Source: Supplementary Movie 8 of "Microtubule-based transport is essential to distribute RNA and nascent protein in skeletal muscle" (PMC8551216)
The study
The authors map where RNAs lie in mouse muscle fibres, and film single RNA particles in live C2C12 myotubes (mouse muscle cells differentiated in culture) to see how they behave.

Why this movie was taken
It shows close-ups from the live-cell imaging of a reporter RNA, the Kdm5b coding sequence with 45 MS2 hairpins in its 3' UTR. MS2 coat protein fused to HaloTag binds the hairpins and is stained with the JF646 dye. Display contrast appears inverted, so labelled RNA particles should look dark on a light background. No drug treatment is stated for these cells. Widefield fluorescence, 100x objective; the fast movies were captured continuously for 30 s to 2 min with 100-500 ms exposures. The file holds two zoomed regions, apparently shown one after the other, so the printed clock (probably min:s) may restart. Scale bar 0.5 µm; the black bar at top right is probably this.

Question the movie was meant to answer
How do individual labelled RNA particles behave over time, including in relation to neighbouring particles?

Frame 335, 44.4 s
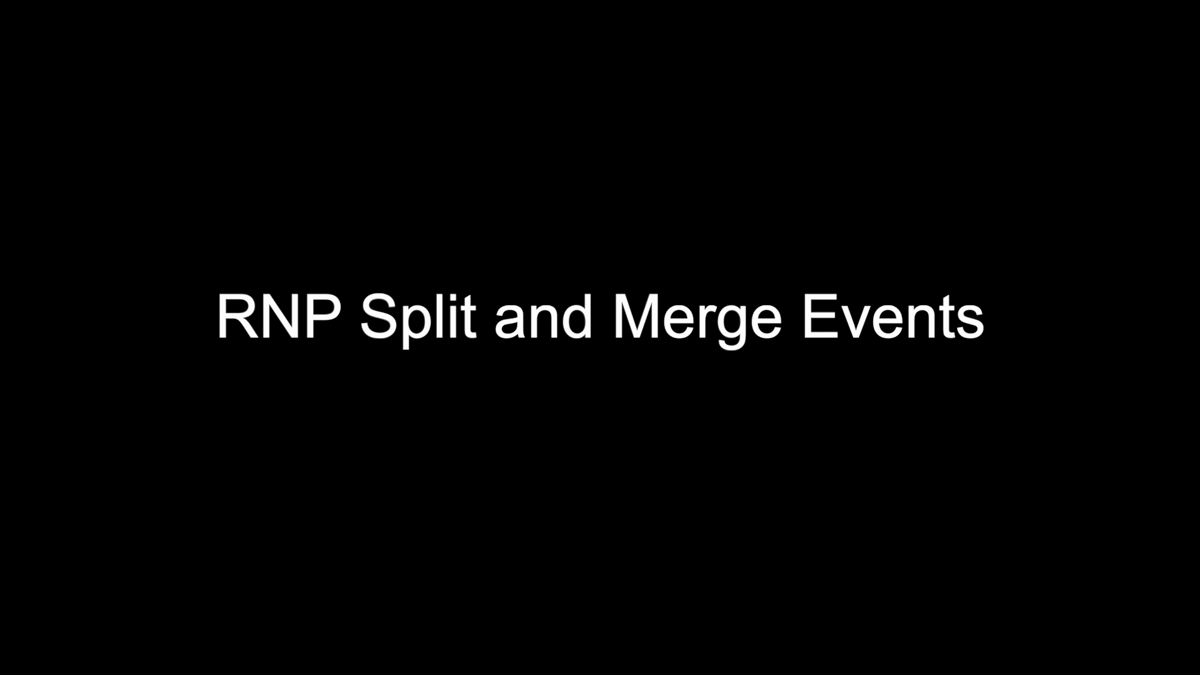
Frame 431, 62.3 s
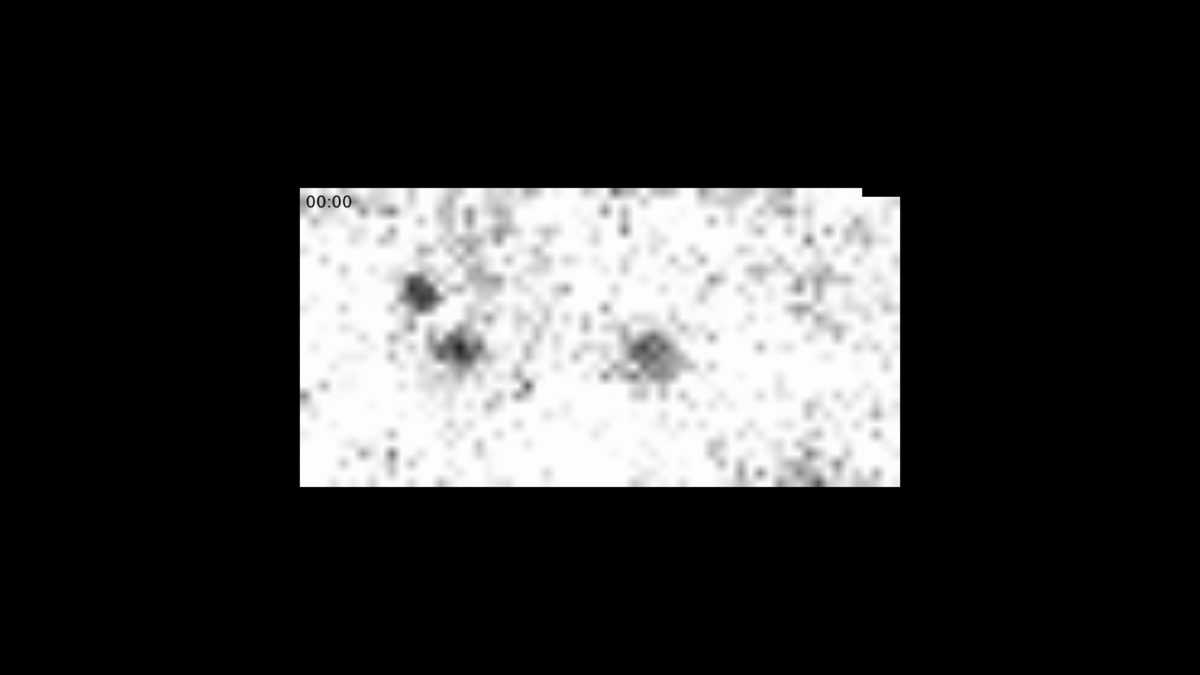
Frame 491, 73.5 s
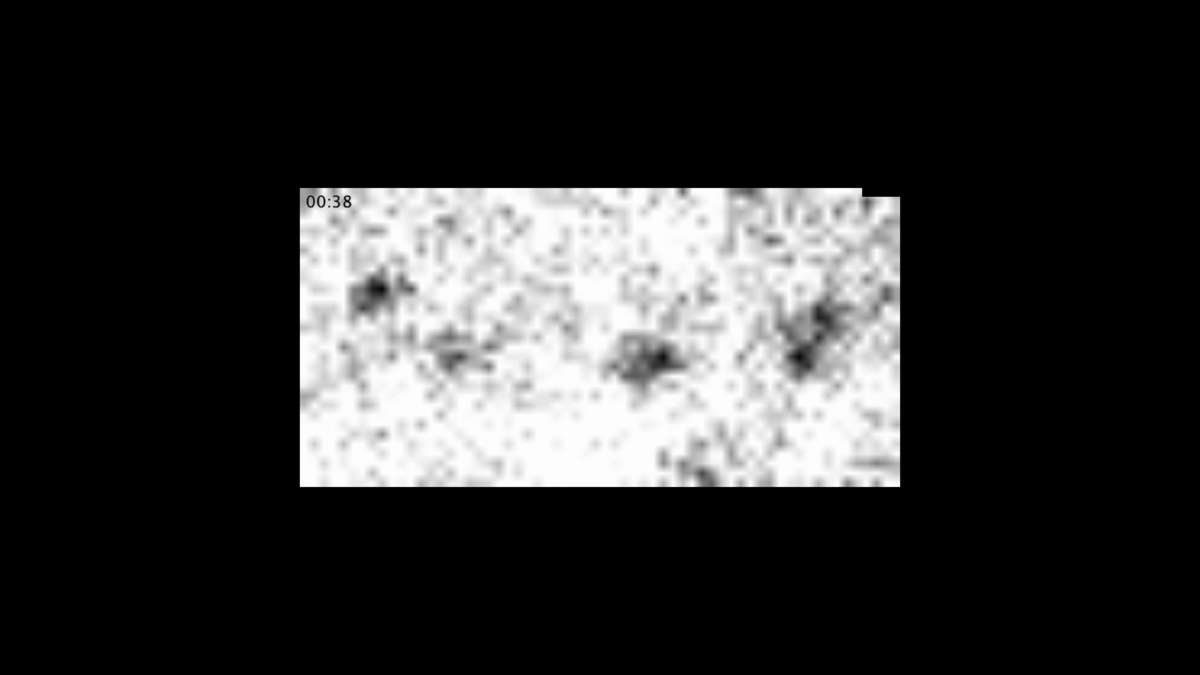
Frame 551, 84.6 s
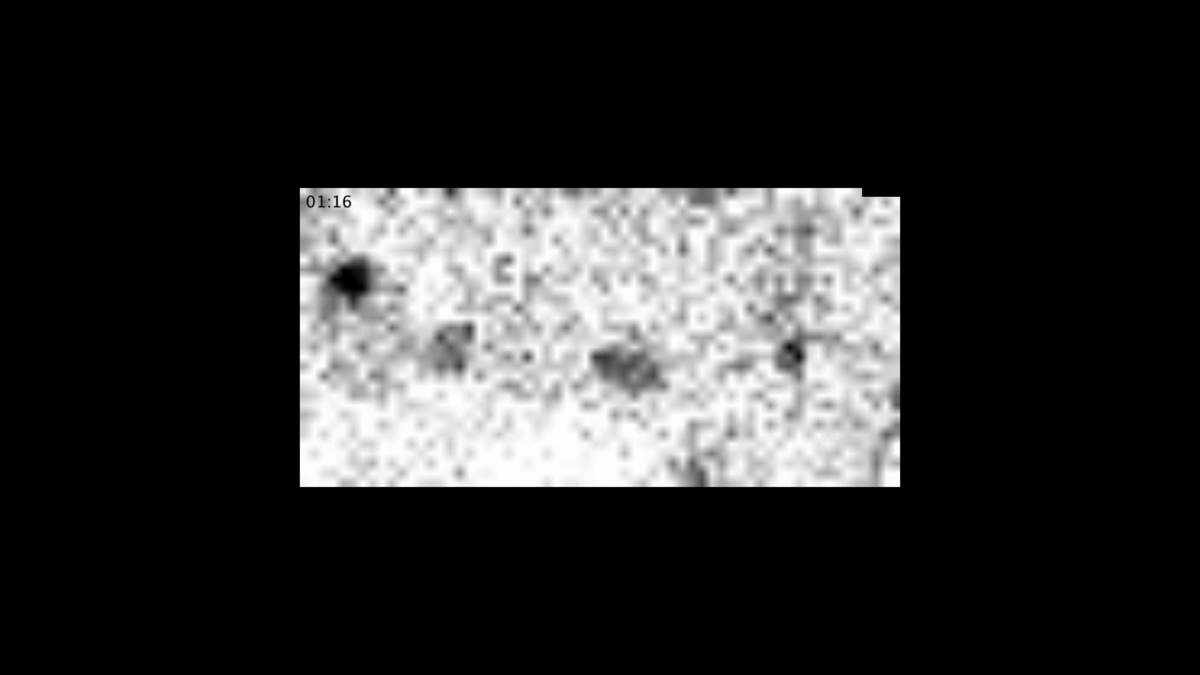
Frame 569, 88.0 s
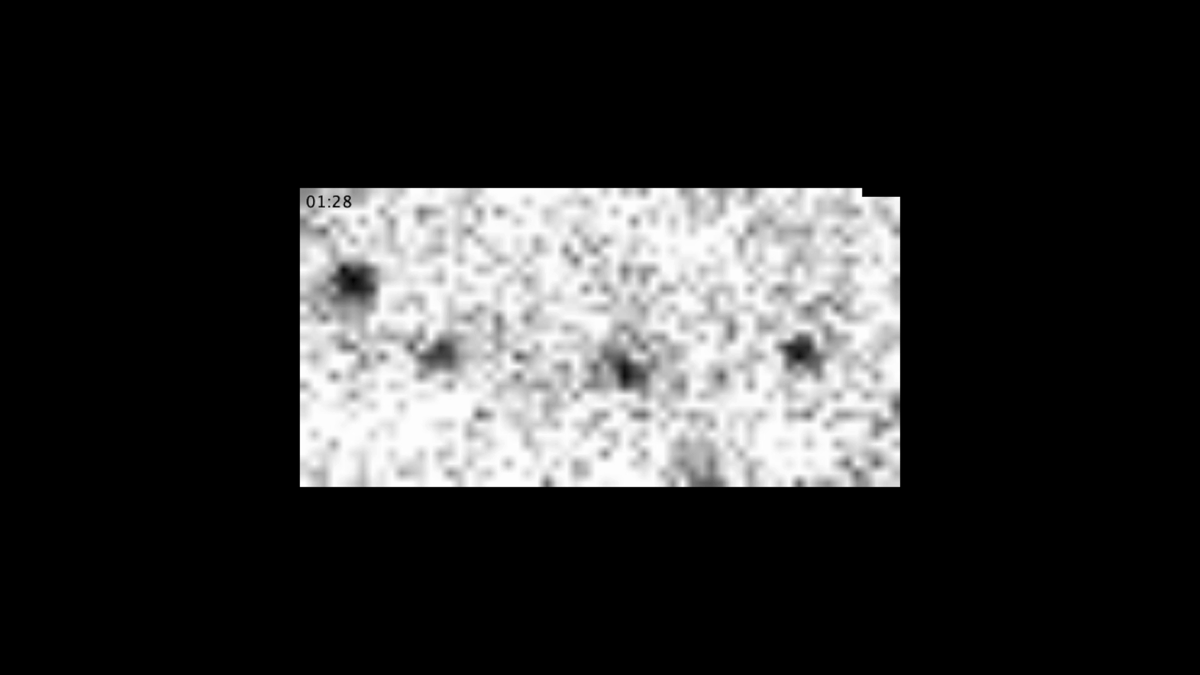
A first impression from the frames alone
A fast RNP arrives and becomes one lasting, brighter spot with a resident RNP. Seen: an RNP crosses more than 5 µm in about 4 s of the printed clock, reaches the outer RNP, and a single compact spot with raised signal remains for about 44 s and shifts as one body. Inference: added signal, shared movement and persistence favour true association or joint capture. A trap smaller than the optical blur would look the same, and partial display saturation limits the intensity argument. The resident shows how a transported RNP can end up in a multi-RNA particle after transport.

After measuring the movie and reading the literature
Fast RNA particle joins a resident and stays
In one event in one cultured muscle cell, a fast RNA particle crosses about 5 micrometres, reaches a slow one, and the two stay as a single spot of about their combined brightness until the film ends, though whether they are physically joined is untested.

This is one event in one myotube, and physical joining cannot be tested in it: there is one colour, no depth and no raw intensity.

The sighting is right. A particle enters at the right edge, passes the right-hand RNP, crosses the patch as a motion-blurred streak, and sits beside the outer resident for two frames before one spot remains. The middle of the path is faint. The resident's signal steps from about 2100 to 3760 units and stays raised.

The first reader worried about clipping. The same field is in Movie 4, Myotube 1, at a softer contrast, where the spot does not clip. The resident goes from 1708 to 3357, and the arriving particle measured about 1630 just before, partly sharing the resident's area; a smaller aperture also agrees. The spot lasts from clock 0:45 to 1:59. One result goes against a clean sum: the nearest, dimmest neighbour rose 28% at about the same time, while three others were flat or lower. A small focus or background change may contribute.

The meaning is less secure. Sum and persistence favour two units staying together within the blur; they do not show one granule. 'Moves as one body' is weak: the spot shifts 0.2-0.3 µm, then hardly moves, and the resident was drifting before. A slightly wider spot suits two nearby units equally. Nor is lasting union the rule here: of three encounters in the patch, one merger reversed and one particle passed by. Lasting brightening also passes an unverified filter in up to 5 of 178 spots in this cell and 4 of 176 in nocodazole cells, so the arrival, not the brightening, identifies the event.

The paper reports the class and draws the same conclusion, higher-order granules or complexes, and Fig. 8F shows the earlier merger of this patch. It does not quantify this event in what I read. Its overlay carries the particle along a drawn track of about 40 µm that ends at the resident. Docking of transported mRNA at synapses and trapping at actin patches are known in neurons.

A caution on times: Fig. 8F labels the first merger about 8 s, the movie clock gives about 24 s. Clock speeds match the published range; the stated exposures do not match the clock's frame interval. The 74 s may therefore be about 25 s.

Verdict: a real event, already the paper's point; only its durability and approximate additivity are extra, for 1 event.

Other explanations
1. Two RNPs held separately at one site smaller than the blur: about 35%. Fits everything, including the wider spot; nothing excludes it.
2. Different depths, overlap in projection only: about 10%. Needs overlap to the end of the film without separation; not excluded.
3. Resident brightens by refocus or more coat protein while the fast RNP leaves unseen: about 4%. For: the nearest neighbour rises 28% at that time, and lasting rises of at least 80% pass an automatic filter in up to 5 of 178 spots here and 4 of 176 in nocodazole (unverified). Against: the visible arrival, step close to the arriving signal, no particle leaving, other neighbours flat or lower.
4. Display clipping: about 1%. Same step in the unclipped Movie 4.
The refutation named by the first reader, a signal rise without an arrival, was tested only by that scan and is not settled. Of the eight spots displayed, three had position jumps of 5.6-6.0 px, which suggests the tracker switched spots.

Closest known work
PMC8551216 (source, opened): nearest. Same event filmed, same conclusion of higher-order granules. Left as new: only the signal sum and persistence of this one event.
PMC6639396 (opened by keyword): MS2 mRNA granules dock and undock at synapses in dendrites, with RNA numbers estimated. Same arrival and retention, but at synapses, not at a resident RNP.
PMC9804286 (opened by keyword): beta-actin mRNAs anchored in axonal actin patches, others pass by; supports the shared-site rival.
PMC10256740 (opened by keyword): MBNL granules motile or anchored in neurons and C2C12 myoblasts, similar 45xMS2 reporter; no RNP merger in the passages read.
PMC11275876 (opened by keyword): fixed-tissue mRNA puncta of varied size; no live merger.
The earlier merge-and-split papers that the source refers to were not found by my searches and not read.

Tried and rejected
First Movie 4 measurement followed the wrong spot (175,91), which showed no step; corrected to (191,116). The nominal Movie 8 scale was rejected because its bar is clipped. Reduced jitter as proof of joining was rejected because brightness alone lowers it. The step scan was inconclusive: hits unverified, display scale and time sampling differ in Movie 7. Colour extraction of the drawn track was not monotonic (left end 364 at frame 154, 462 at 160 and 175), so its length is approximate. Not run: eye check of the scan hits, coat-protein-only Movie 5.

